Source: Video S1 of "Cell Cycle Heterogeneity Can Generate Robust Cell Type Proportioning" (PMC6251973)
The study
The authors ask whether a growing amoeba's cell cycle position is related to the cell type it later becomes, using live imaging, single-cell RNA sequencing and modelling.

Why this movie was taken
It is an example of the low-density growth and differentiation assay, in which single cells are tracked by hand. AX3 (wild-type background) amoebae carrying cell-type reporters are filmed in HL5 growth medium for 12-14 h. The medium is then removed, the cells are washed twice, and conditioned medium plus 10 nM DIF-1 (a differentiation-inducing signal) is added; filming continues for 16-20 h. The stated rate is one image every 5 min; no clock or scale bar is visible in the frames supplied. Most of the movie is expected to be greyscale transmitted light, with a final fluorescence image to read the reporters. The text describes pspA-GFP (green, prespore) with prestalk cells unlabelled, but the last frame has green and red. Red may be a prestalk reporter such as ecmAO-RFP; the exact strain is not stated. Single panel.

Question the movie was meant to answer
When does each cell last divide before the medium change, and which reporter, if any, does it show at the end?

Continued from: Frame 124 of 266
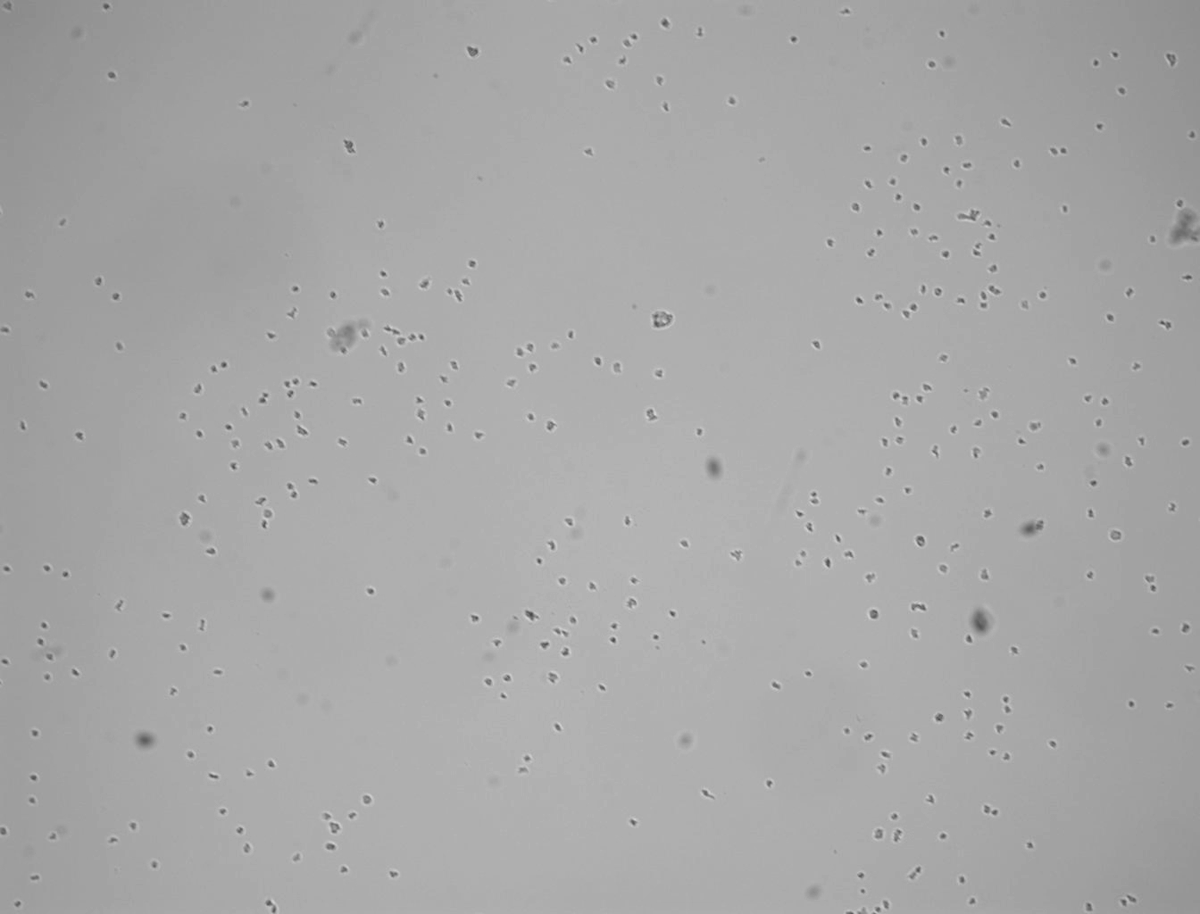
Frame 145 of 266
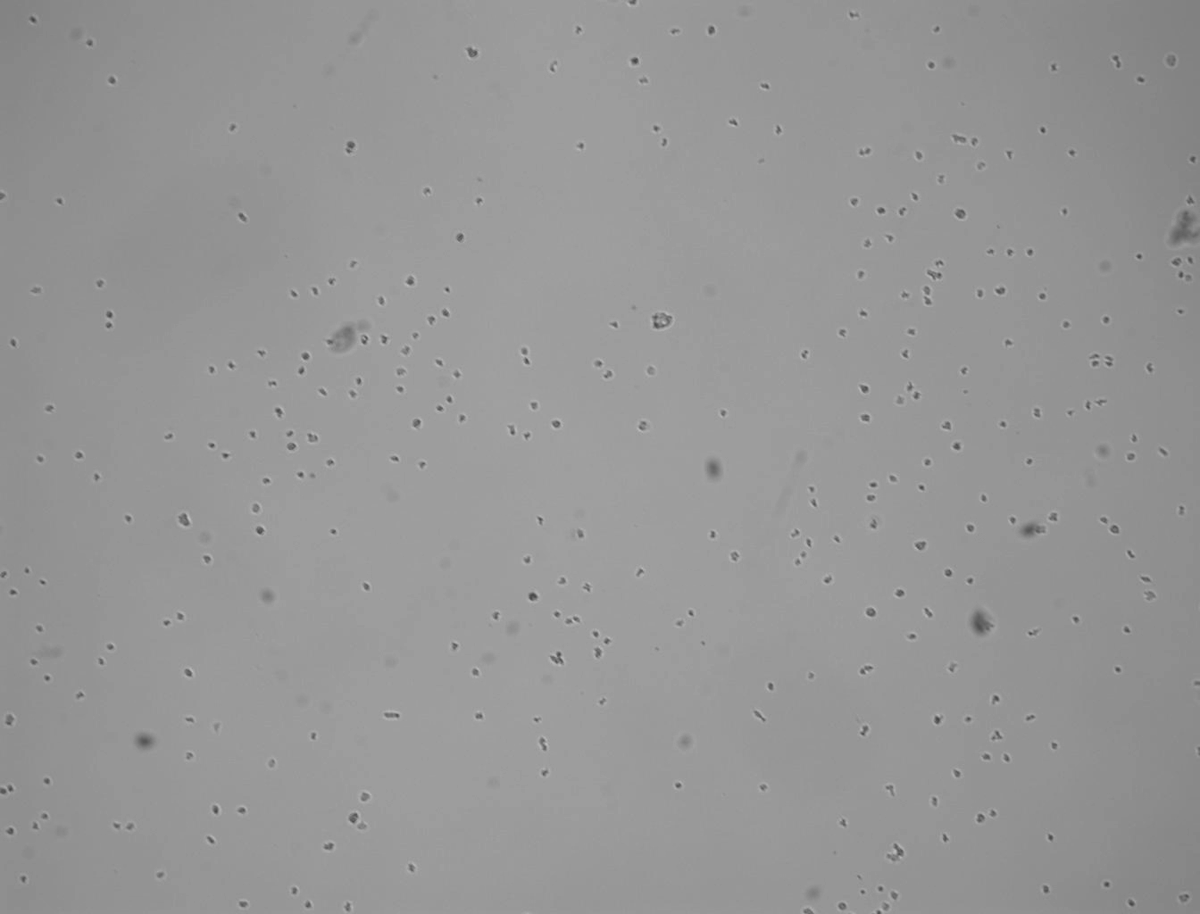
The amoebae keep dispersing by crawling and show no renewed proliferation; the number of separate bodies falls by about 7%. Part of the fall comes from pairs. In several places two crawling cells meet and become one compact, darker body that stays together for the rest of the interval. Lasting adhesion with one cell on top of the other, engulfment and fusion would all look like this in transmitted light; starved Dictyostelium are known to become more adhesive, so tight pairing is the simplest guess. Such bodies would blur division histories, because one body may hold two lineages.

The upper-left family loosens into fairly even spacing and the upper-right family thins, as undirected motility would produce. If the disturbance was the medium exchange, about 5-6 h have passed without streaming. Low density probably keeps the cells from aggregating, leaving conditioned medium and DIF-1 to supply the signals. The exchange reading also gains support from timing: the movie runs about 15-16 h beyond the disturbance, close to the stated differentiation period, so the growth phase may simply be shortened.

The large dark body at the lower-left edge of the upper-left family stays nearly in place while its outline changes, so it is a live, poorly migrating cell. Fate remains unreadable in transmitted light.

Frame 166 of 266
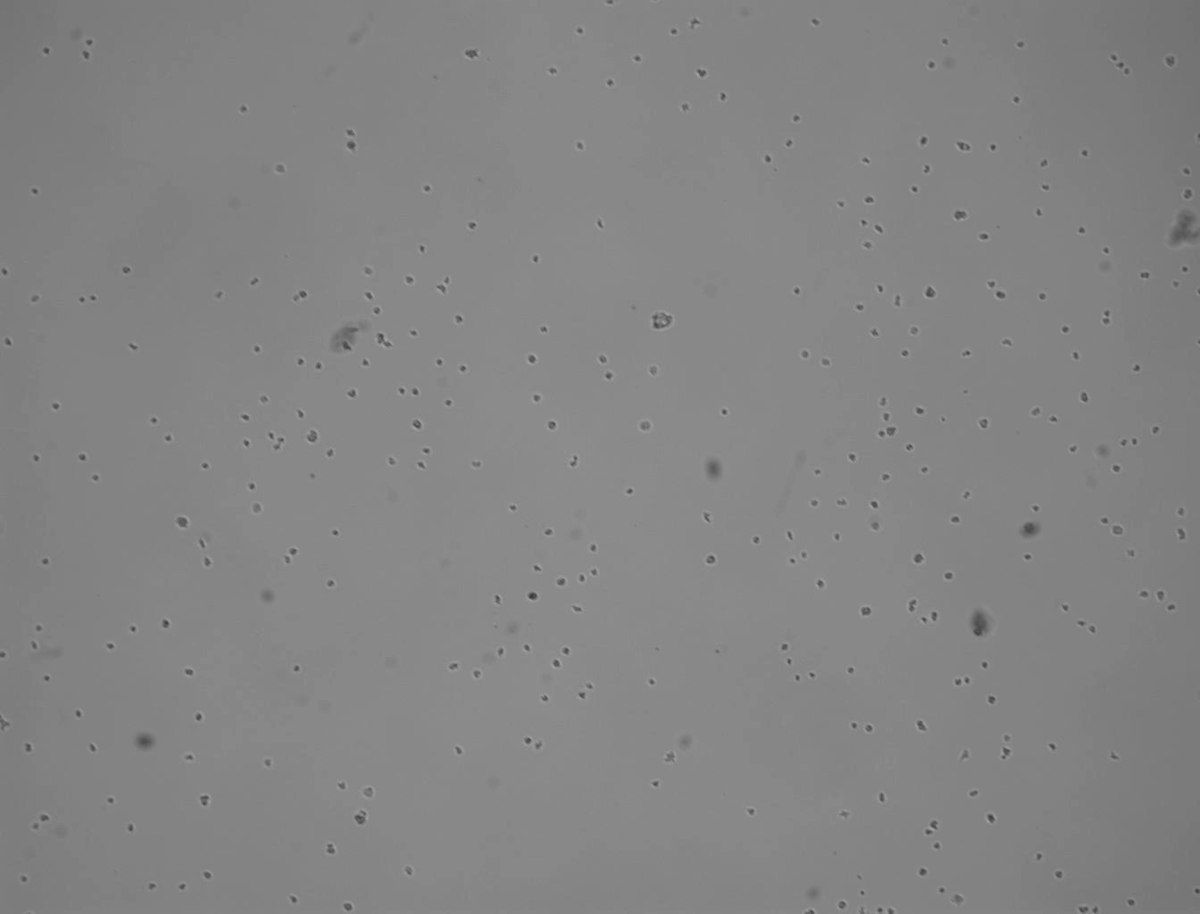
The amoebae remain growth-arrested and motile, and more of them join in lasting pairs. The number of separate bodies drops by another 7%, and several two-cell contacts resolve into single compact bodies, some of which persist for the rest of the interval. Right of centre, two cells touch and are replaced, within about 10 min, by one conspicuously large, dark, round body. Tight adhesion, engulfment and fusion remain possible, and only labelled membranes or nuclei would separate them. A few single bodies also come apart into two, which could be late division or a pair separating.

About 7-8 h after the disturbance there is still no mound. If the medium exchange is correctly identified, cells are probably changing gene expression in response to starvation, conditioned medium and DIF-1.

Crawling continues to erase family structure. The upper-left family thins, and a tight foursome at the right of the upper-right family scatters. Lower in that family, several small cells gather around a larger one, but neighbours do not follow, so this looks like chance contact rather than aggregation.

Motility differs between cells: several large round ones near the centre barely move while smaller neighbours travel several body diameters. They may be strongly attached, multinucleate, paired or unhealthy. Immobility alone says nothing about prestalk or prespore fate.

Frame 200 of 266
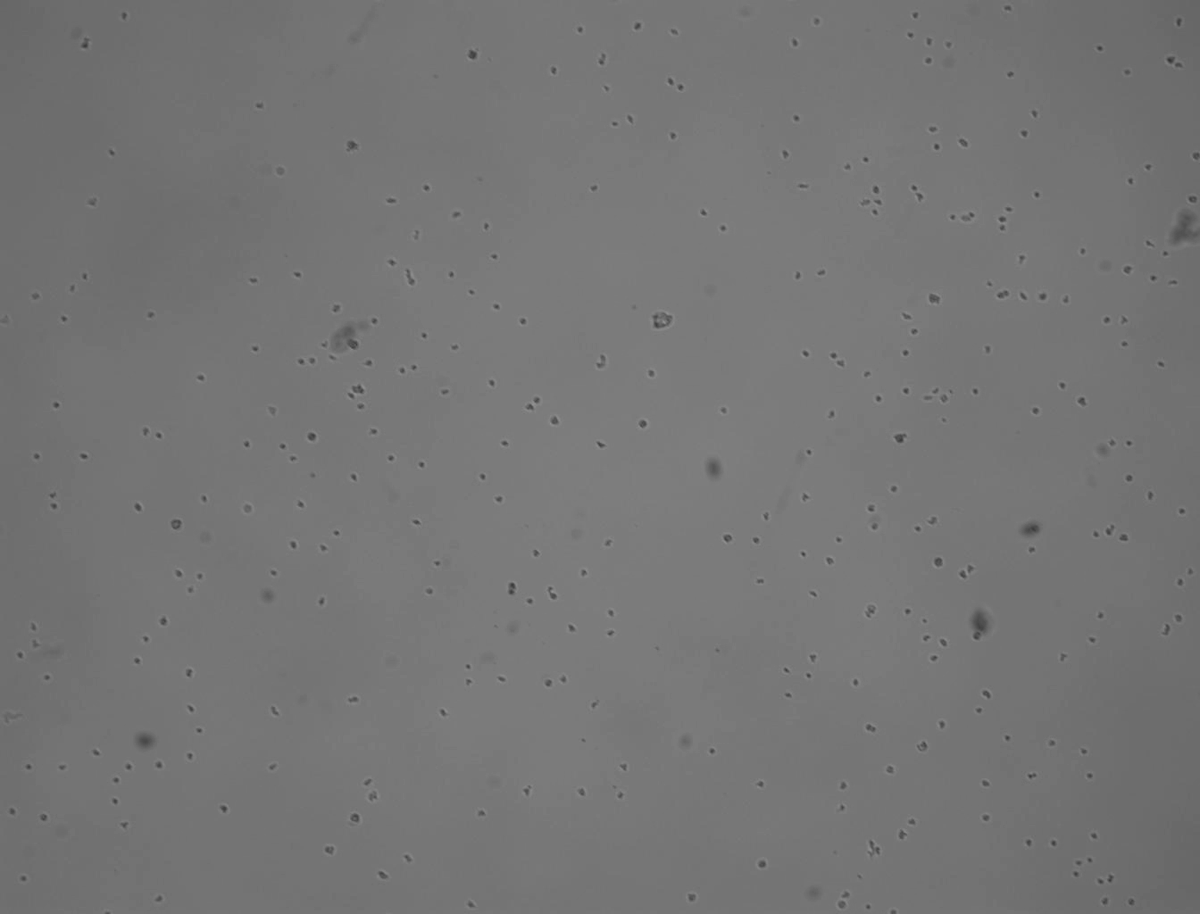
The amoebae remain motile and solitary, and some of the close pairings loosen. The number of separate bodies rises by about 8% while bodies become slightly smaller, but this need not be growth: splits and joins of touching cells occur at similar rates, so most of the gain probably comes from contacts coming apart. A little division may continue. Early in the interval one small isolated cell below the upper-left family pinches into a dumbbell and its halves crawl apart, as growing cells did. If that was mitosis, it came about 7-8 h after the disturbance. In normal development, cell-cycle genes are reactivated before the slug stage (PMC3386910), so late division without feeding is possible.

In the upper-right family, cells meet in small knots and short rows that form and loosen within about half an hour. One row of four ends as a looser cluster, while another row assembles higher up. Neighbours do not flow toward them, so chance meetings are enough to explain these groups. Elsewhere, starved Dictyostelium make cAMP-signalling and adhesion proteins, so weak attraction or stickiness may contribute.

Some large, round cells, such as those near the centre and in the upper-left family, have still barely moved, so their poor motility is persistent. Prespore or prestalk gene expression may already be under way, but transmitted light cannot reveal it.

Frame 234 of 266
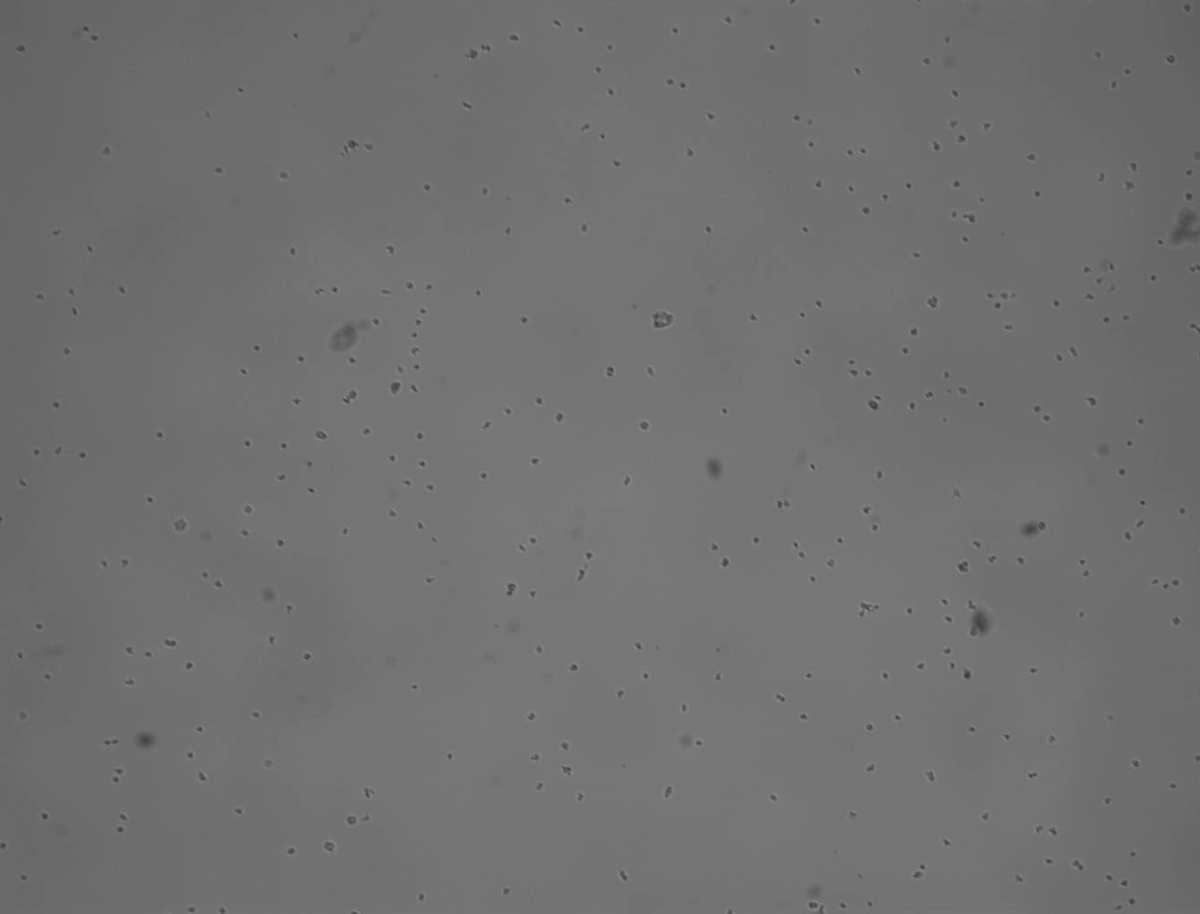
The amoebae remain solitary and growth-arrested almost 14 h after the disturbance. Over another 2.8 h at the stated rate they keep crawling with no clear net gain, and the small knots I described in the upper-right family have largely come apart. Weak attraction or stickiness may still operate: a loose, spaced line of about eight cells stands along the right side of the upper-left family, and small clusters form near the dark bodies at lower right. The line's cells do not touch and their neighbours do not follow, so I would not call it a stream; chance alignment is possible.

My picture of persistently immobile large cells needs narrowing. The ones at the centre and lower left barely move, but a dark one right of centre crawls several body diameters, and another, farther lower right, becomes irregular and shifts among smaller neighbours. These two are therefore alive, with motile cortices. DIF-1-driven fate choice is probably under way, but still unreadable here.

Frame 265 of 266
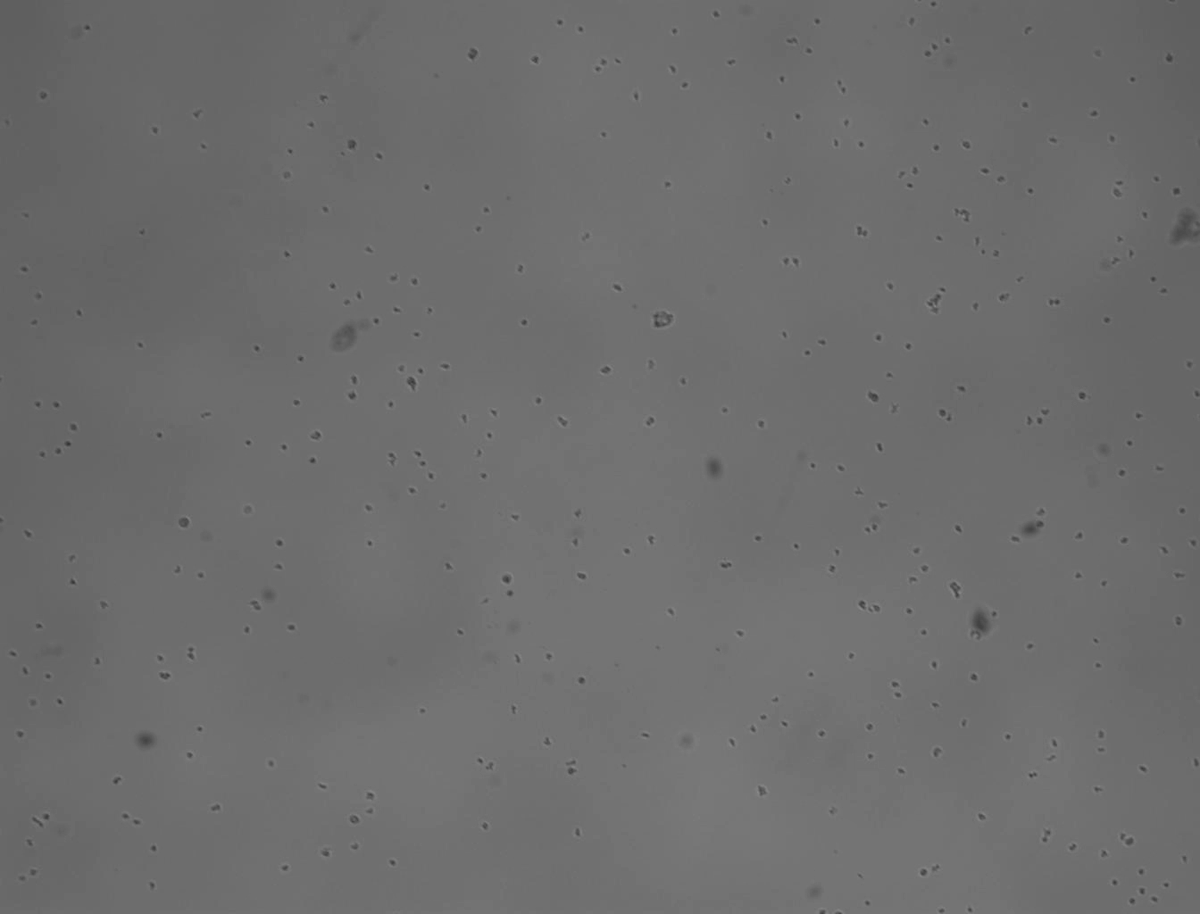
The amoebae finish the transmitted-light record still solitary and motile, about 16 h after the disturbance, near the lower end of the stated differentiation period. Over another 2.6 h there is no clear net gain in cells, so growth arrest appears sustained. The spaced line beside the upper-left family breaks up as its members crawl apart, which favours chance alignment over streaming. A short row assembles below and right of centre and persists loosely for more than an hour, but it recruits no stream. Weak attraction remains possible.

Near the top left, small cells leave a dark, round body they had surrounded, so that clump was at least partly a temporary contact rather than dividing daughters. The dark cell right of centre that had travelled now barely moves, so its motility is intermittent.

By now, DIF-1 and conditioned medium have probably driven cell-type gene expression, but only fluorescence can show which reporter each cell carries. Because families have intermingled, those fates must be linked to division history by tracking, not by final position.

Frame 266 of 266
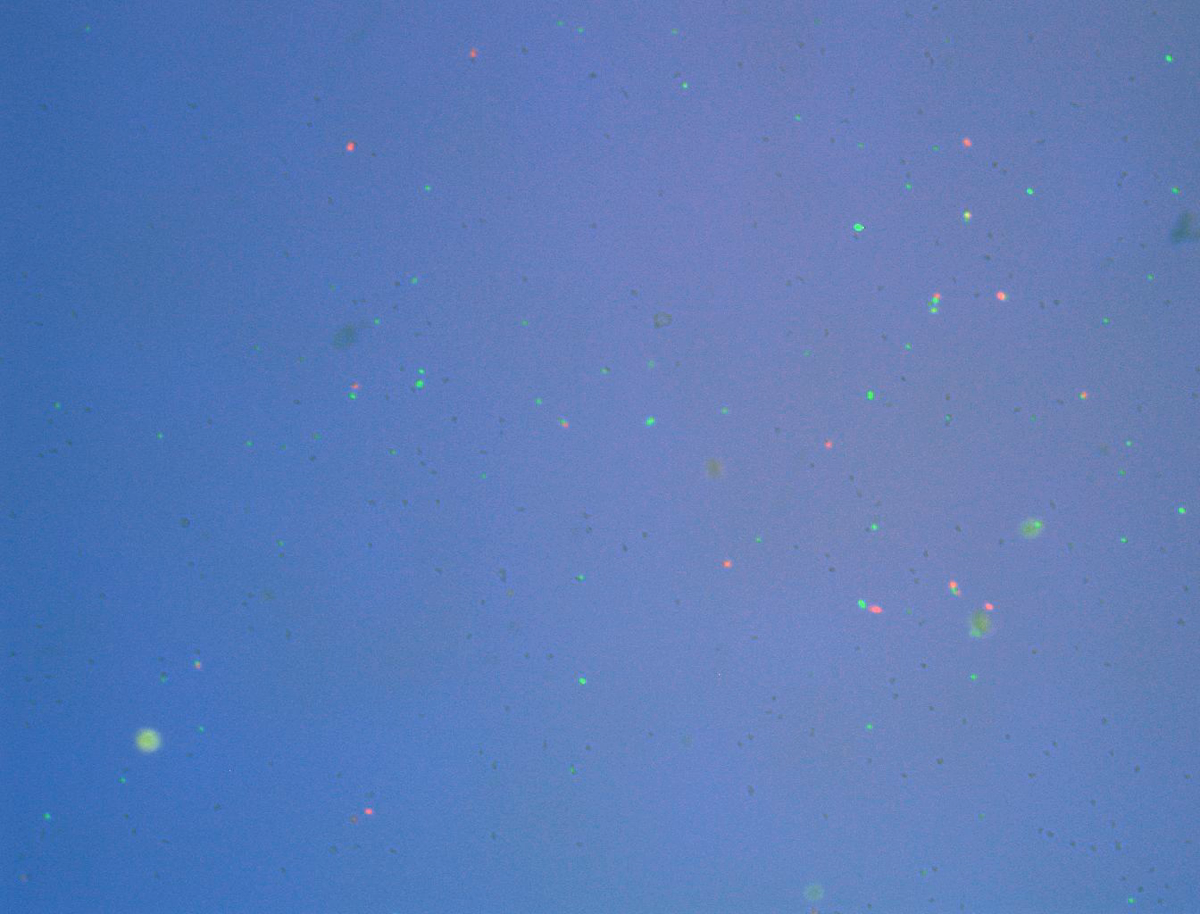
The amoebae now reveal divergent fates, although the switch in imaging only reads out gene expression that built up over earlier hours. Roughly three-quarters of about 360 bodies show no detectable reporter. About 55 carry only pspA-GFP, at levels that differ several-fold, indicating prespore expression, and about 20 show the second reporter, probably prestalk. Differentiation therefore occurred without a mound, but in a minority of cells. Unlabelled cells may be uncommitted or below detection, so they cannot be scored as prestalk.

Opposite fates occur side by side, as in the touching pair below and right of centre, despite a shared bath of DIF-1. This suggests cells differed in responsiveness; in other work, cell cycle phase at starvation has been proposed to set sensitivity to DIF-1 (PMC8606421), which only division histories can test here. About half of the probable prestalk signals have pspA-GFP touching or overlapping them. Many of these sit on two-lobed or clustered bodies, so close contact and movement between exposures explain some, while a few may co-express.

Bright pspA-GFP cells and probable prestalk cells tend to be larger than unlabelled ones. The two dark bodies near the top left carry the probable prestalk reporter but landed with the disturbance. The large dark body right of centre, which carries pspA-GFP, formed when two cells came together. The compact round cell left of it, near the centre, also carries pspA-GFP. The blurred glowing bodies are probably autofluorescent debris.

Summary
Dictyostelium amoebae first grow as single cells, then starve and differentiate without building a mound, because sparse cells receive conditioned medium and DIF-1 instead of signals from an aggregate. Early on they divide without synchrony, adding about 40% more cells in the first 2.5-2.8 h and about two-thirds by frame 69, and daughters drift apart by undirected crawling. Between frames 69 and 70, at about 5-6 h, every cell suddenly spreads and ruffles and new bodies land; this is probably the medium exchange. It is earlier than the stated 12-14 h, but the 1.7-fold growth fits about 6 h at an 8.3 h cycle, so the growth phase is probably shortened. Clear divisions, common before, then almost cease for more than 4 h. From about frame 127, pairs of cells join into compact, darker bodies, and separate bodies fall by about 13% by frame 166; later many contacts come apart and the number recovers, with at most a little late division. No streams form, and families intermingle. After 15-16 h, fluorescence shows about 55 pspA-GFP-only bodies at very different levels, about 20 with the second, probably prestalk, reporter, and roughly three-quarters with neither. When expression began is not visible.

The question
The movie answers the question partly. Frame 266 gives reporter state directly: prespore, probable prestalk, several with both signals close together, and a majority unlabelled. The last division before the exchange can be timed for many cells: frames 1-69 show cells rounding, pinching into dumbbells and separating within 5-10 min (for example at frames 11, 21, 39, 45 and 62). The exchange itself is inferred, from frames 69-70. Linking the two needs tracking by hand, because contacts, crossing paths and edges break automatic links. One probable link is a large round cell just left of centre, which appears to stay undivided from about frame 44 to the end and carries pspA-GFP, so its last division came at least about 2 h before the exchange. One cell cannot show a bias. Bodies that landed with the exchange, or that may contain two joined cells, should be left out of the scoring. The movie shows different fates in one shared bath, but I cannot say from it whether cell cycle position biases them.

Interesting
1. Large cells split several ways during growth (frames 19-42); one rounds at frame 25 and is three cells by frame 27. They were probably multinucleate, so "last division" may mean cytokinesis without a recent mitosis. Confidence is fairly high for the splitting, moderate for the nuclei. A histone-RFP marker with a PCNA S-phase reporter would separate nuclear from cell division.

2. After the exchange, two cells often become one compact body (frames 127-160), some for hours. One, formed right of centre at frames 149-151, is later a large dark body with pspA-GFP. Tight adhesion, engulfment or fusion could explain this. Confidence in the joining is good, and in its cause low. A mix of two constitutive cytoplasmic labels, with a membrane marker, would tell content mixing from contact.

3. Bright pspA-GFP and probable prestalk bodies are larger than unlabelled ones, and opposite reporters touch at frame 266. Larger cells may differentiate more readily, paired cells may signal to each other, or thick bodies may simply pass detection more easily. Two probable prestalk bodies near the top left arrived at frame 70, so they lack histories. Time-lapse of both reporters with lineage tracking, a reporter-free control, and contacts compared with randomised neighbours would distinguish these.

